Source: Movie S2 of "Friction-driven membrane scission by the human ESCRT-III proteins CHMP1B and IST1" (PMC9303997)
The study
A cell-free reconstitution with purified human proteins. Membrane nanotubes are pulled from giant unilamellar vesicles (GUVs) with an optical trap, and the authors test what CHMP1B and IST1, which coat the outside of membrane tubes, do to the tube, alone, with the ATPases VPS4B or spastin, or under mechanical force.

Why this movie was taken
It is the mechanical-force test on a coated tube; a bare tube was the control. A GUV (egg PC with 40% DOPS) is held by an aspiration pipette, and a tube joins it to a streptavidin-coated bead in the optical trap. Full-length CHMP1B labelled with LD555 (green) and unlabelled IST1 residues 1-189 were bound to the tube, which is then moved along its axis, with pulling at 3 µm/s. Magenta is the membrane dye DOPE-ATTO488. Confocal imaging; the printed clock runs from 0 to 155 s over 83 frames (about 1.9 s apart if evenly spaced). The scale bar is probably 10 µm, as in the matching figure. The black arrow was added by the authors.

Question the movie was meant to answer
How do the membrane tube and its protein coat respond to axial movement and pulling?

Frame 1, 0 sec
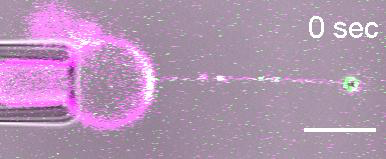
A membrane nanotube links a lipid reservoir, the GUV, to the trapped bead, and the frame shows it continuous over roughly 26 µm (if the bar is 10 µm). Suction draws part of the vesicle into the pipette as a tongue and sets membrane tension; tension and bending stiffness together set the tube's radius and the force on the bead. A bare fluid tube normally lengthens by drawing lipid from the GUV.

CHMP1B and IST1 change that picture. In known structures they co-assemble as a helical coat around the outside of a tube, with CHMP1B against the charged lipids and IST1 forming the outer layer. Such a coat can constrict the tube and probably impedes lipid flow beneath it. Axial movement therefore tests whether the coat slides, stretches or stays put, and whether the tube can still feed itself lipid or breaks.

At this moment the coat looks patchy: CHMP1B is concentrated in spots along the tube, with sparser signal between. It also lies on the GUV surface facing the tube and around the bead. The brightest spot on the GUV side is rich in both lipid and CHMP1B, perhaps a local bulge or attached membrane. The tube is too thin to measure its radius here, and IST1 is unlabelled, so its presence is inferred.

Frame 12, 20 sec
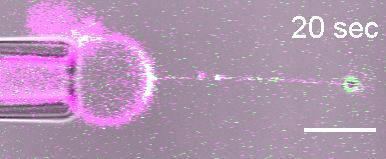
The tube and its coat are essentially at rest over these 20 s. The distance from GUV to bead holds at about 26 to 27 µm, whereas continuous pulling at 3 µm/s would have added tens of micrometres, so this serves as a baseline before axial loading.

The stillness is informative. The brightest CHMP1B patch and the fainter ones further along the tube recur within about half a micrometre of their starting places, without spreading or merging. A protein diffusing freely on a fluid membrane at about 1 µm²/s would wander several micrometres in this time, so the patches are probably assembled polymer, although subunits could still be exchanging. Fluctuations in the faint stretches between them are within the noise and do not show growth or loss of coat.

Beside the brightest patch, a separate lipid-rich spot with little CHMP1B sits slightly off the tube axis. It is more likely a small attached vesicle or membrane bud than a swelling of the tube itself.

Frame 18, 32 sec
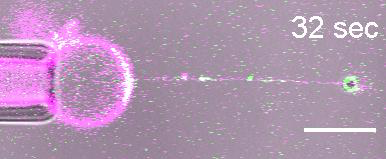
The coated tube is now loaded along its axis and lengthens without breaking. The pipette carries the GUV away from a nearly stationary bead, taking the tube from about 26.5 to nearly 30 µm. The GUV draws back about 1 µm at 24 to 26 s, pauses, then moves about 2 µm in the last interval, so this is stepwise displacement, not sustained pulling.

The CHMP1B patches show where the added length goes. The brightest shifts about 2 µm toward the GUV and one nearer the bead about 1 µm, so every span between landmarks grows by roughly 10%. If lipid simply entered a fluid tube at the GUV neck, the patches should stay put relative to the bead; in the authors' bare-tube control a lipid bulge beside the bead does exactly that while the tube changes length severalfold. The distributed extension suggests the coat couples mechanically to the membrane and hinders feeding. Probably the sparsely coated stretches thin, or the coat itself stretches; a 10% change is too small to tell here. The patches remain distinct, with no clear sliding past each other or loss of coat.

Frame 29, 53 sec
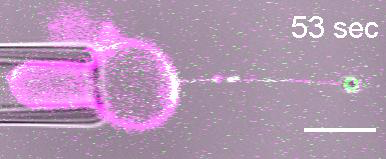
The tube now takes the opposite load and shortens without going slack. It first lengthens a little more, to nearly 32 µm by 36 s, and holds until 49 s without visible loss of its main patches. Between 49 and 53 s the GUV advances on the bead and tube length falls to about 24 µm, below the starting length.

The landmarks draw together in near proportion. The span from GUV to brightest CHMP1B patch shrinks from about 10 to 7.6 µm, and from patch to bead from 22 to 16.4 µm, roughly a quarter each. If a fluid tube emptied into the GUV at its neck, patches should keep their distance from the bead and the GUV should swallow the nearer ones. A continuous rigid coat should resist or buckle, yet the line stays straight.

The coated tube therefore behaves like an extensible string. Lipid signal per length rises by about a quarter while the tube's summed lipid and CHMP1B signals stay nearly the same, so the membrane probably widens with most of its lipid kept in the tube, and the coat packs more closely. Some lipid could still have slipped back beneath the coat, within the roughly 10% noise.

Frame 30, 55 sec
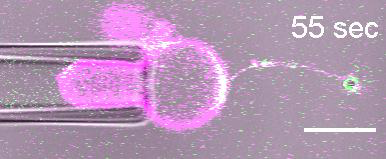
The coated tube now buckles: it can no longer take up all the shortening. The GUV advances another 6 to 7 µm, cutting its distance from the nearly stationary bead from about 24 to 17 µm, and the tube bows into a smooth arc nearly 3 µm off the axis.

A bare fluid tube under tension would stay straight as its lipid drained into the GUV. The bow shows that this tube has lost that tension and keeps excess length, probably because the CHMP1B-IST1 coat resists compaction or slows lipid return. This limits my "extensible string" description to smaller compressions.

Buckling is only part of the response. The visible contour is about 18 to 19 µm, a minimum because some could lie out of focus, so the tube apparently still shortened. The CHMP1B patches keep their order and remain on the arc. One smooth curve suggests some bending stiffness, though a slack tube in flow could look similar.

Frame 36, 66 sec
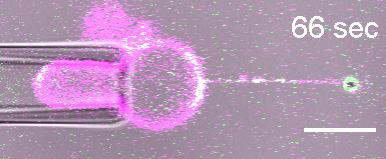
The coated tube recovers from buckling in two steps: it first takes up its slack, then lengthens along its axis. The GUV initially presses further in, to about 13 µm from the bead by 57 s, and the bowed tube stays there until 60 s. As the GUV withdraws, the arc flattens at a nearly constant visible contour of 15 to 16 µm. Only in the last 2 s does the straight tube extend to about 20 µm.

That sequence supports real axial shortening during compression: the tube is almost straight at 16 µm, so little length was probably hidden out of focus. Now that it is straight at 20 µm, its lipid signal per length is about 1.3 times the resting value and its summed lipid signal is close to rest, so most lipid probably stayed in a widened tube instead of draining into the GUV.

During re-extension the CHMP1B patches move away from the bead in their old order, and the spans on both sides of the brightest one lengthen. Stretch is again distributed along the tube, with no break. CHMP1B signal dims while the tube is bowed but returns, which favours defocus over coat loss. Buckling is therefore reversible here, although any subtler coat damage would be invisible.

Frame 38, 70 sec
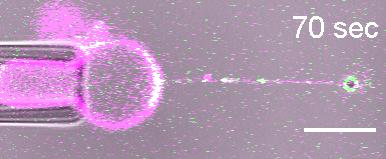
The coated tube is stretched again at close to the nominal pulling speed and holds. It stays near 20 µm until 68 s. The GUV then withdraws about 6 µm in a single step of roughly 2 s, returning the tube to about its resting 26 µm.

The extension is again shared along the tube. The span from bead to brightest CHMP1B patch grows from about 13 to 17 µm, and from that patch to the GUV from about 7 to 9 µm. The next patch separates from it as well. The brightest patch still lies about a third of the way from GUV to bead, much as before compression, so buckling caused no large lasting rearrangement.

The line beside the GUV is now faint and interrupted, probably because this stretch thinned or left focus. A complete break there before or during the pull is unlikely, since the patches followed the GUV by several micrometres, but a break just afterward cannot be excluded.

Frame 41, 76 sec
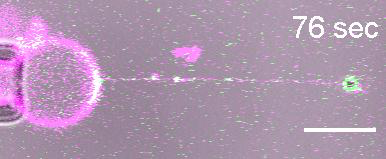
The coated tube is now pulled to about 34.5 µm, longer than at any earlier point, and still does not visibly break. The GUV withdraws 2 µm by 72 s, pauses until 74 s, then moves just over 6 µm in about 2 s. The visible line again reaches the GUV, so the break I could not exclude at 70 s did not happen.

Extension is shared but uneven. The two bead-side spans, brightest CHMP1B patch to next and next to bead, each grow by about 40% from 70 s, while GUV to brightest patch grows only about 20%, from 9 to just under 11 µm. Lipid feeding at the GUV neck should give the opposite pattern, so the case for hindered entry strengthens. Probably the bead-side stretch is more sparsely coated and more compliant.

Bilayers tolerate only a few percent area strain, so the tube must narrow, gain lipid, or both. Lipid signal per length drops to about 80% of its value just before this pull, which is what the length ratio predicts if no lipid enters. Narrowing therefore probably supplies most of the extension.

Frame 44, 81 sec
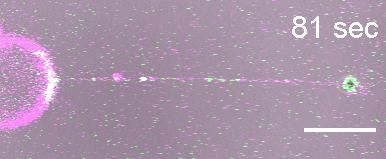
The coated tube keeps extending without a visible break, now to about 41 µm, more than half again its resting length. It holds near 34.5 µm until 79 s, then the GUV withdraws about 6 µm in roughly 2 s, matching the nominal pulling speed.

The hold is informative. If lipid were slowly entering at the neck and letting the stretched bead-side segments recoil, the CHMP1B patches should creep toward the bead. They stay within about 0.3 µm, so no such relaxation is visible over 3 s.

During the pull every span lengthens: GUV to brightest patch by about 14%, that patch to the next by 27%, and the next to the bead by 16%. Stretch is thus more evenly shared than in the last pull, which weakens my idea that the whole bead-side stretch is more compliant; compliance probably varies locally with coat density. With no added lipid, the tube's mean radius would have to fall to about 85% of its value before this pull. The radius itself is below resolution, but lipid signal per length falls to nearly that fraction, about 88%, while the summed signal is unchanged, so the tube probably narrows with little lipid entry.

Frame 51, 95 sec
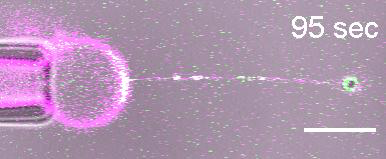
The coated tube survives its greatest extension yet, then shortens along its axis instead of buckling. The GUV withdraws about 3 µm by 83 s, pauses, then draws back another 1 to 2 µm by 87 s, taking the tube to about 45 µm, roughly 70% beyond rest. The GUV then returns, bringing it to about 31 µm by 95 s without a visible break.

Shortening is distributed like the extension: GUV to brightest CHMP1B patch falls from about 13 to 9.5 µm, that patch to the next from 10 to 6, and the next to the bead from 21.5 to 15. The order and rough proportions at comparable lengths during the first pull are restored, so large irreversible coat rearrangement is unlikely.

At full stretch the lipid signal per length is only about 60% of rest, as expected for the resting membrane drawn out 1.6-fold, and it recovers to nearly 90% at 95 s. Probably the tube narrows and then widens again around a nearly fixed amount of lipid; CHMP1B per length falls and recovers in parallel.

A slight bow of about half a micrometre, at a length above rest, may mean falling tension or retained lipid, but it is near the detection limit.

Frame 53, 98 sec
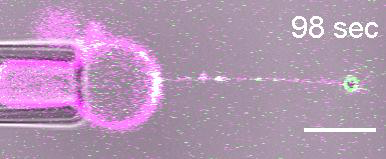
The coated tube continues to shorten along its axis and is back at about its resting length without buckling. The GUV advances about 1.5 µm and then 3 µm, taking the distance to the nearly stationary bead from about 31 to 26.5 µm.

Compression is shared almost evenly: GUV to brightest CHMP1B patch, that patch to the next, and the next to the bead each shrink by roughly 13 to 16%. Emptying a freely sliding tube only at the GUV neck would instead shorten the nearest span. More probably, coat and membrane contract together: lipid signal per length is back at its resting value, so the tube has probably widened again with its lipid retained.

The slight bow at 95 s has not grown and looks nearer a quarter of a micrometre, so retained slack now seems unlikely. The brightest patch still lies about a third of the way to the bead, giving no sign that stretching by some 70% permanently lengthened one segment. The lipid-rich spot moves with its neighbouring patch, supporting attachment to the tube.

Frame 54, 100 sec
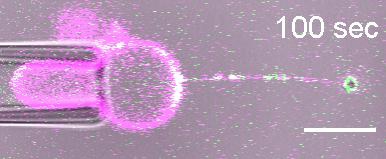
The coated tube is pushed below its resting length and begins to bow, though it still takes up nearly all the compression along its axis. The GUV advances about 3 µm, cutting its distance to the nearly stationary bead from about 26.5 to 23.5 µm. The tube's middle arches about 0.7 µm off axis, roughly twice the deviation at 98 s. An arc that shallow hides less than 0.1 µm of visible contour. The tube's summed lipid signal does not fall as it shortens, so the membrane probably widens and the coat compacts, with little lipid lost to the GUV.

The spans from GUV to brightest CHMP1B patch and from the next patch to the bead each shrink by about 12–13%; the short span between changes less, near measurement error.

The bow reopens the retained slack I called unlikely at 98 s. The tube looked straight near 24 µm in the first compression, so bending may now start slightly earlier, perhaps because stretching left a little excess length or tension is lower. Drag from the movement could also contribute.

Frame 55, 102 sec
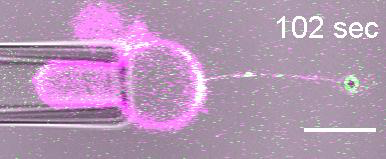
The coated tube still absorbs compression mainly by shortening along its axis, and its bow barely deepens. The GUV advances another 3 µm or so, cutting its distance to the bead from about 23.5 to 20.5 µm, while the arch grows only from about 0.7 to 0.8 µm. Buckling alone would have thrown those 3 µm into an arc several micrometres high. Early bending therefore does not mean the coat has reached a limit.

Shortening is again shared along the tube: GUV to brightest CHMP1B patch falls from about 7.1 to 5.8 µm, that patch to the next from 5 to 4.4, and the next to the bead from about 11.5 to 10. The next patch was diffuse at 100 s and looks compact now, so its position carries an error that makes small differences between spans meaningless. Draining only at the GUV neck would spare the two bead-side spans, so deformation lies within the tube.

Lipid and CHMP1B signals both drop by about 30%. A loss of lipid alone would dim only the membrane, so part of the tube is probably leaving focus, and this frame cannot tell widening from drainage.

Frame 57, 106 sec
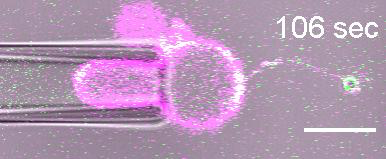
The coated tube starts to buckle markedly again, but only after further axial shortening. The GUV first advances about 3 µm, leaving a gap of about 17 µm, and the arch deepens only to about 1.4 µm. Nearly all of that shortening is therefore lost contour. Over the next 2.5 µm, down to about 14.5 µm, the arch reaches about 2.6 µm and stores roughly 1 µm of contour, leaving about 15.5 µm visible.

At the same 17 µm gap, the first compression produced a bow twice as deep. That approach was about twice as fast, so buckling may depend on rate: slower pushing probably gives lipid time to slip back beneath the coat, or the coat time to compact. Different starting tension or coat condition after stretching could also explain it.

The CHMP1B patches keep their order. The brightest now merges visually with the neighbouring lipid-rich spot, so detailed span measurements are unreliable.

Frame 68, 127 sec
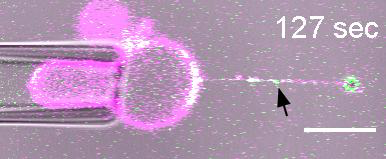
The coated tube survives its deepest compression and springs straight again, with no break visible. The GUV closes the gap to about 13.5 µm by 110 s, pauses until 117 s, then presses to about 10.5 µm by 123 s and stays there at 125 s. Between 125 and 127 s it withdraws roughly 10 µm, well above the nominal pulling speed, leaving a straight tube about 20.5 µm long.

During the pause the arch appears to sink from about 2.5 to 2 µm or less at a nearly fixed gap. This would fit the rate-dependent shortening I suggested, with lipid slowly returning to the GUV, but the tube also dims in both lipid and CHMP1B, so it may be bending out of focus. That also makes the 12 to 13 µm contour at 123 s a minimum.

The main CHMP1B patches reappear in order, the brightest still a third of the way to the bead, as at this length earlier, which argues against lasting large-scale coat rearrangement. Lipid signal per length is again above rest, so the shortened tube has probably kept most of its lipid. The authors' arrow marks the next patch, rich in CHMP1B relative to lipid; the tube is continuous there.

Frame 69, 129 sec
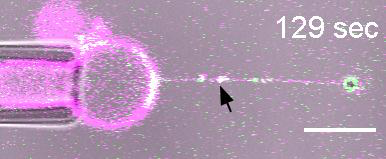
The coated tube takes up its full resting length again after deep compression, at about the nominal pulling speed. The GUV withdraws about 6 µm in roughly 2 s, stretching the straight tube from about 20.5 to 26.5 µm without a visible break.

All spans lengthen: GUV to brightest CHMP1B patch from about 7 to 9 µm, that patch to the next from 3.3 to 4.7, and the next to the bead from 10.5 to 13.5. These lie within about 0.6 µm of their values at this length at 98 s, so the second buckling left no large lasting deformation. The coat and membrane probably still extend together, and lipid and CHMP1B per length are no lower than at rest, so neither was lost in the compression.

The lipid-rich spot now separates clearly from the brightest patch and shows CHMP1B too, so it may be partly coated, though its brightness fluctuates.

The arrow now marks the brightest patch, not the one it marked at 127 s, so it does not follow one fixed site on the tube.

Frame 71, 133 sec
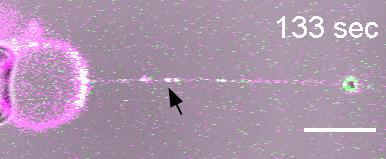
The coated tube is pulled again after its second buckling and still stretches along its whole length, with no clear break. The GUV withdraws about 1.7 µm by 131 s, then 8 µm in the next 2 s or so, somewhat above the nominal speed, taking the tube to about 36.5 µm.

During the fast step, GUV to brightest CHMP1B patch grows by about 23%, that patch to the next by 40%, and the next to the bead by 26%. The middle span also stretched most in the 81 s pull, consistent with a locally compliant, perhaps sparsely coated stretch. Repeated buckling has therefore not noticeably freed lipid to feed the tube only at its GUV neck.

The brightest patch, which the arrow follows, now appears as two spots about 1 µm apart. Tension may be opening a gap between coated segments, but one noisy frame cannot distinguish this from intensity flicker. The lipid-rich spot again shows little CHMP1B, which weakens my 129 s suggestion that it is partly coated.

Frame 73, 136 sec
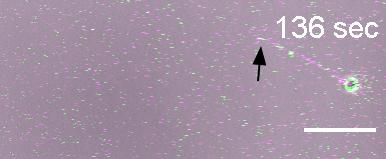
The coated tube has apparently broken under axial load, and its bead-side part survives as a long free filament. By 134 s the GUV had withdrawn another 8 µm, stretching an apparently continuous tube to about 44.5 µm, close to its earlier maximum. Two seconds later the GUV has left the field and a line about 14 µm long swings off the pulling axis, ending freely at the arrow. Part of it could be out of focus, and the break itself falls between frames.

The CHMP1B-bearing spot on the remnant is probably the patch nearer the bead; if so, its span recoiled from about 20 to 9 or 10 µm, below its resting 13.5. Lipid signal per length beside the bead roughly doubles at the same time, as expected if a stretched tube springs back with its lipid still inside. The same recoil would put the break about 31 µm from the bead, at the brightest patch. The authors' arrow, which marks their scission point, sat there until 134 s, though that patch is not recognisable now and the GUV-side end is unseen.

In other work, pulling tubes under BAR-protein scaffolds raises local tension through friction until the membrane ruptures [PMC5576516]; that could act here, but tension is not reported. A severed bare tube would be expected to round up or pearl. This one stays slender, probably because the CHMP1B–IST1 coat holds it, though 2 s is short.

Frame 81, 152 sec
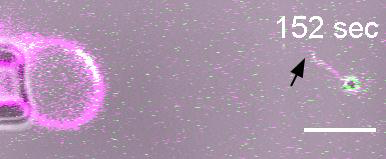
The severed tube stays separated and its bead-side remnant shortens without collapsing, while the returning GUV confirms the break: it comes back into view intact and still aspirated, with no visible tube bridging the roughly 28 µm to the free tip. The failure was therefore in the tube rather than lysis of the GUV.

Recoil is fast, then slow. The visible remnant falls from about 14 to 9.5 µm by 138 s, hovers near 8.5 µm until 146 s, and measures 6.5 to 7 µm at 150 to 152 s, though tilting out of focus could account for some of this. Release of stored tension probably drives the first phase; later, the membrane may widen or drain toward the bead, or the coat may compact.

A filament persisting for 16 s strengthens the case that CHMP1B–IST1 holds it against rounding up. The GUV's CHMP1B-rich cap, which faced the tube while it was attached, now sits some 20 to 30° off that axis, so the vesicle has probably turned once released. The cap could include retracted tube, but CHMP1B already lay there at the start.

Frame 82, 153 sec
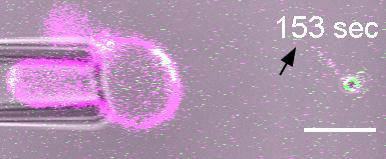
The break looks permanent on this timescale, and lipid was not in short supply: the GUV closes to about 23 to 24 µm from the bead, advancing roughly 11 µm, yet no visible tube spans the gap, although a tube bridged longer distances before rupture.

The vesicle's tongue, now seen in full, reaches about 13 µm into the pipette. At that diameter it holds some 250 µm² of membrane, whereas a 45 µm tube of assumed radius 20 nm needs only about 6 µm². The GUV therefore probably had ample lipid at rupture, which supports failure through poor lipid entry or local weakness under the coat, not an exhausted reservoir.

The bead-side remnant stays about 7 µm long but swings roughly 10° and dims. Flow or thermal motion probably turns it partly out of focus; this interval shows no clear further retraction. The CHMP1B-rich cap keeps its place on the GUV, as expected for a stable assembly, though not proof of one.

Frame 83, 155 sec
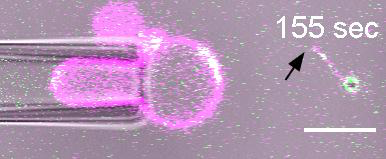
The severed tube ends the movie as a slender, still-coated remnant, and its earlier dimming was probably loss of focus rather than loss of coat. The remnant is again about 7 µm long at nearly the same angle, but lipid and CHMP1B are now both clear along it, with a bright CHMP1B-bearing spot near the free tip. Some 19 s after the break it has neither rounded up nor been absorbed by the bead, so the coat probably still supports it, although its lack of a connection to the GUV may also limit where its lipid can go.

The GUV advances nearly 6 µm, to about 18 µm from the bead, without re-forming a visible tube. Its tongue stays near 13 µm and its CHMP1B cap moves with it, giving no sign of lysis or spreading.

Overall, the coated tube stretched and shortened reversibly along its length, buckled under compression, and finally broke under renewed pulling, probably because the coat hindered lipid entry. Friction, scission-like constriction and local weakness cannot be separated here.

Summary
CHMP1B and IST1 form a coat around a membrane tube joining the GUV to the trapped bead. IST1 is unlabelled, so its presence is inferred. CHMP1B lies in patches that stay in place at rest (0–20 s). As the GUV moves, the tube stretches and shortens along its whole length, with the patches keeping their order. It buckles when the gap falls to about 17 µm (55 s), straightens by 66 s, then extends from about 20 to 45 µm by 87 s, roughly 70% beyond rest. By 98 s it is back near its resting length with similar patch spacing. Across these straight states, lipid and CHMP1B per length fall and rise in near inverse proportion to length, so the tube narrows and widens around a nearly constant amount of membrane and coat. A second, deeper compression (100–125 s) shortens and bends it; by 127 s it is straight and by 129 s back at resting length. Renewed pulling takes it to about 44.5 µm at 134 s, and by 136 s it has broken. The bead-side remnant recoils quickly, then slowly, but remains slender at 155 s. The coat probably couples to the membrane and hinders lipid flow.

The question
Largely answered for the response, not for the mechanism. The coat moves and deforms with the tube instead of letting lipid enter freely at the GUV neck: the spans between CHMP1B patches change together (32, 53, 76–102, 129–133 s), and at full stretch lipid signal per length is about 60% of rest, as expected without lipid entry. In the authors' bare-tube control, pulled faster, lipid per length barely changes with tube length, a bulge keeps its distance from the bead, and the tube shortens without bowing. Compression of the coated tube gives both axial shortening and reversible buckling (55–66, 106–127 s). Renewed pulling ends in rupture between 134 and 136 s, and the returning GUV confirms it (152–155 s). The authors' arrow and the recoil both place the break near the brightest CHMP1B patch. Force, absolute radius and the moment of rupture are not shown, and the tube had survived a similar length before. Friction, as proposed for BAR-protein scaffolds [PMC5576516], constriction and accumulated weakness therefore remain possible.

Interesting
1. Buckling may depend on rate. At a 17 µm gap, the faster first compression bowed the tube nearly twice as far as the slower second. Slow lipid drainage or coat compaction could explain this. Confidence is low to moderate, because history also differed. Test: compress fresh tubes at several speeds in varied order, recording force.

2. The severed tube recoils in two phases, from about 14 to 9.5 µm by 138 s, then to about 7 µm. This could be elastic release followed by viscous relaxation of coat or membrane. I am confident of shortening, less of its time course, because the remnant tilts. Test: cut bare and coated tubes by laser and follow them in fast 3D imaging.

3. The GUV's CHMP1B-rich cap faces the tube while it is attached but lies some 20 to 30° off that axis at 150–155 s. The tube may have held the cap or vesicle in orientation; the pipette's long excursion or focus could also explain it. Confidence is low to moderate. Test: 3D imaging with FRAP before and after severing.

